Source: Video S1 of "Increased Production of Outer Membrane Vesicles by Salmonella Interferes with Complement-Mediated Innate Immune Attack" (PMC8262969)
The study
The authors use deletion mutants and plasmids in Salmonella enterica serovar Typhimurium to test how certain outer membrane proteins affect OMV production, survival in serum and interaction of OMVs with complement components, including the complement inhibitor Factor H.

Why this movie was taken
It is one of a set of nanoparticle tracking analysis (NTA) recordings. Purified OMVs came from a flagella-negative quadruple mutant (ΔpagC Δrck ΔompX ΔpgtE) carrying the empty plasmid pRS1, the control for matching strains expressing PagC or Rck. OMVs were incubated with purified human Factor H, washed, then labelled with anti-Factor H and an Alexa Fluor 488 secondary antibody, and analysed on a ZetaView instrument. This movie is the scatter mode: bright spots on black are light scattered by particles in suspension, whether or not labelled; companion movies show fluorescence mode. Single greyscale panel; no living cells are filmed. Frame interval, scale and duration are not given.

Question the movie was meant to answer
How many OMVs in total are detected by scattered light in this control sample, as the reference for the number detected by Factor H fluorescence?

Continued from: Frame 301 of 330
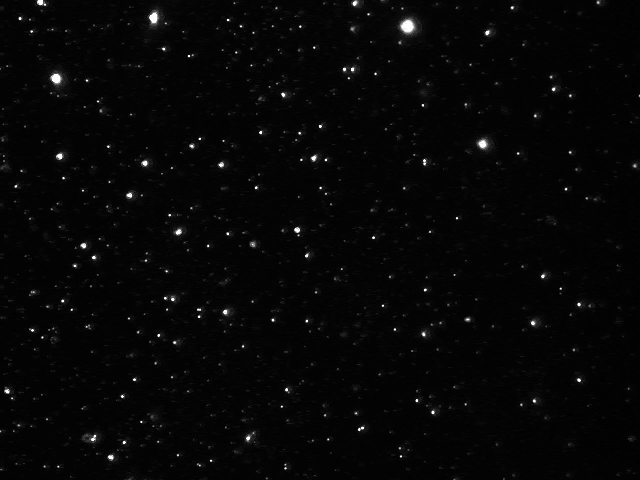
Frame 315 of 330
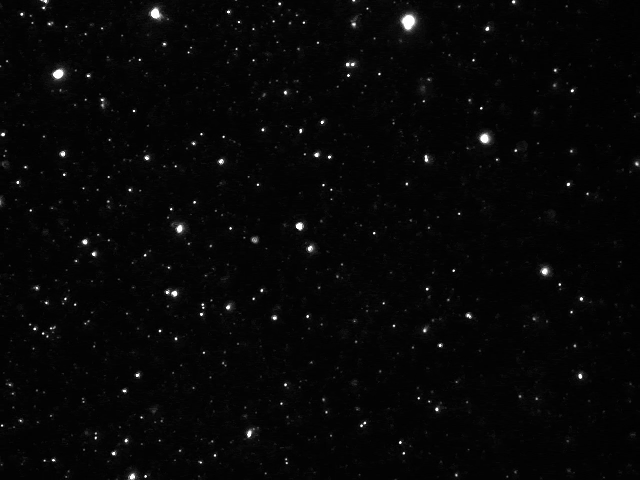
The OMVs of the eleventh volume stay passive, creeping up and slightly right with their neighbours intact, and more slowly than in any earlier volume. No mid-position jump has appeared by 315. That does not break the pattern: every earlier jump came between the 15th and 16th frames of a position, so this one is due at the next frame.

Scatter again changes much faster than position. The large particle left of centre dims at 303, brightens, dims at 308, then peaks at 313. The upper of two bright neighbours near the centre is faint from 303 to 308 while the lower flares at 305, 307 and 308. Another, farther left, dims around 306 and is bright again by 308. A faint ring-shaped particle among them keeps its place but also varies in brightness by nearly twofold. Their separate rhythms argue against a shared change in illumination or focus and again suggest irregular OMV clusters or aggregates tumbling.

Near the top, two small neighbours draw closer while the flow carries both, as independent diffusion can do. Total abundance shows no clear change.

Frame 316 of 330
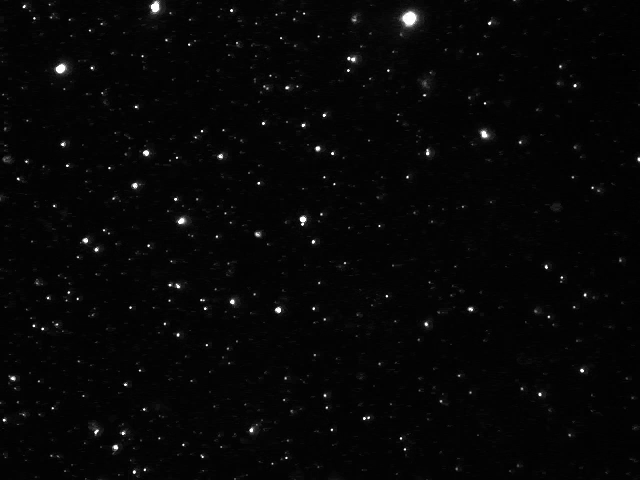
The OMVs of the eleventh volume make their mid-position jump exactly where it was due, between frames 315 and 316, with the population carried up and mostly slightly right. This is the eleventh in a row. Landing halfway through a 30-frame position, it suggests two 15-frame recording blocks separated by an unrecorded pause. Drift is slowest in this volume and the jump is the shortest too, again worth about 20 frames of drift, as a pause of fixed length predicts.

The displacements are shared but not identical. Of the two neighbours at far left, the lower rises clearly further than the upper, and several particles to their upper right move almost straight up. Independent diffusion during a pause would scatter the steps like this, although turning can also shift a particle's bright centre.

Many particles change scatter across this one step: a faint one left of centre becomes bright, while the lower of the central pair dims. Clusters would have time to turn during a pause. The ring is now a compact, lobed spot; it turned or changed depth. Abundance looks similar, so vesicle loss is not indicated.

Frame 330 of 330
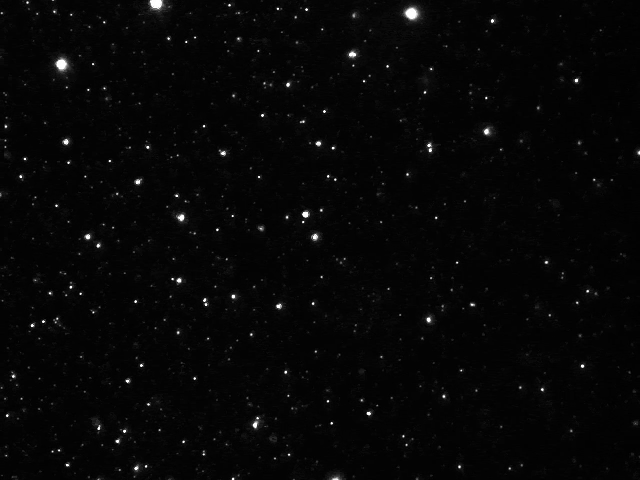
The OMVs of this eleventh and last volume stay passive to the end of the recording, creeping up and slightly right with their neighbours intact and without a second jump. A bright particle has entered at the bottom edge by 330 as another begins to leave at the top, so transport still exchanges particles. The creep is now only about a third of its rate in the fifth volume. Drift rose to that peak and fell again position by position, as it might if the positions cross a slow flow that is fastest mid-channel; that is a guess.

Scatter again reverses while position barely changes. The large particle left of centre swells at 318, shrinks, peaks at 325 and shrinks again. The one near the bottom is small at 323 and flares at 325; the small companion above it has shown on and off since early in this volume, so it is part of a turning cluster or a neighbour often hidden by glare. The two small neighbours near the top close up until they can no longer be told apart. Diffusion can bring that about, and it does not show that they have joined.

Abundance remains similar, with no sign of vesicle loss. These positions together give the total-particle reference, but proteins or aggregates may be included, and Factor H binding must come from the fluorescence recording.

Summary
Purified *Salmonella* OMVs are closed outer membrane bubbles with no motors, so in suspension they move only by Brownian motion and fluid drift. Within each sampled volume they crept together up and slightly right, keeping their neighbours. Entirely new sets of particles appeared at frames 31, 61 and then every 30 frames to 301, which fits an instrument stepping through 11 positions. A single shared jump midway through each position (frames 16, 46, and so on to 316) fits a recording pause: from the second volume on it equals about 20 frames of drift, in the drift's own direction, and particles also scatter from one another about as 20 frames of diffusion would make them. Drift was fastest in the fifth volume and about a third of that in the last.

Scatter changed faster than position. Bright particles flared, dimmed and changed outline almost from frame to frame, independently of one another and often reversibly, most simply because irregular clusters, probably of OMVs, were tumbling. A few bright particles instead travelled steadily on their own course, two of them brightening or fading progressively (70–90, 127–135, 256–270), probably at another depth. Abundance stayed broadly similar after a poorer first volume, and particles entered and left with the flow. I saw no clear bursting, fusion or lasting separation.

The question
This movie answers the question partly. Each volume shows hundreds of separate scatterers: at one fixed threshold roughly 300 clear ones per frame in the first and 415–510 in the others, mostly faint. The control sample is therefore particle-rich. The matching fluorescence recording shows only about 70 spots per frame at the same threshold, so few fluorescent spots do not reflect missing particles; the PagC and Rck fluorescence recordings show several times more. These are rough counts, and settings may differ between recordings. A true total needs the instrument's own threshold, sampled volume and dilution. Others dilute to 50–200 particles per frame (PMC8508895), so crowding could merge some here. Clusters may count as one, flickering particles may be missed, and detection falls toward the right in every volume, as it does in the PagC and Rck scatter recordings. Scatter also cannot distinguish OMVs from protein or antibody aggregates, or show Factor H binding.

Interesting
1. Bright scatterers reshape reversibly without coming apart (151–179, 256–269, 289–293). They could be OMV clusters formed during pelleting, as reported for other vesicles (PMC6459479), or bridged by antibodies. I am fairly confident of tumbling, less of OMV clusters and unsure of their cause. Cryo-EM and NTA before and after each centrifugation and antibody step, with Fab fragments as a control, would test this.

2. Scatter intensity varies widely: many faint particles accompany rare, very bright ones (121, 151, 196). Besides clusters, this could reflect different vesicle types, such as blebbed OMVs and larger vesicles from lysed cells (shown in *Pseudomonas*, PMC4834629), perhaps altered by the missing membrane proteins. This is a guess. Density-gradient fractions, cryo-EM and comparison with wild-type OMVs would test it.

3. A ring-shaped particle flashes for a frame or two at similar diameter (273–299), suggesting rotation at nearly constant depth. I am moderately sure. Irregular particles could then be counted intermittently, biasing a scatter-to-fluorescence ratio. Simultaneous two-channel tracking, with smooth beads as a control, would test this.

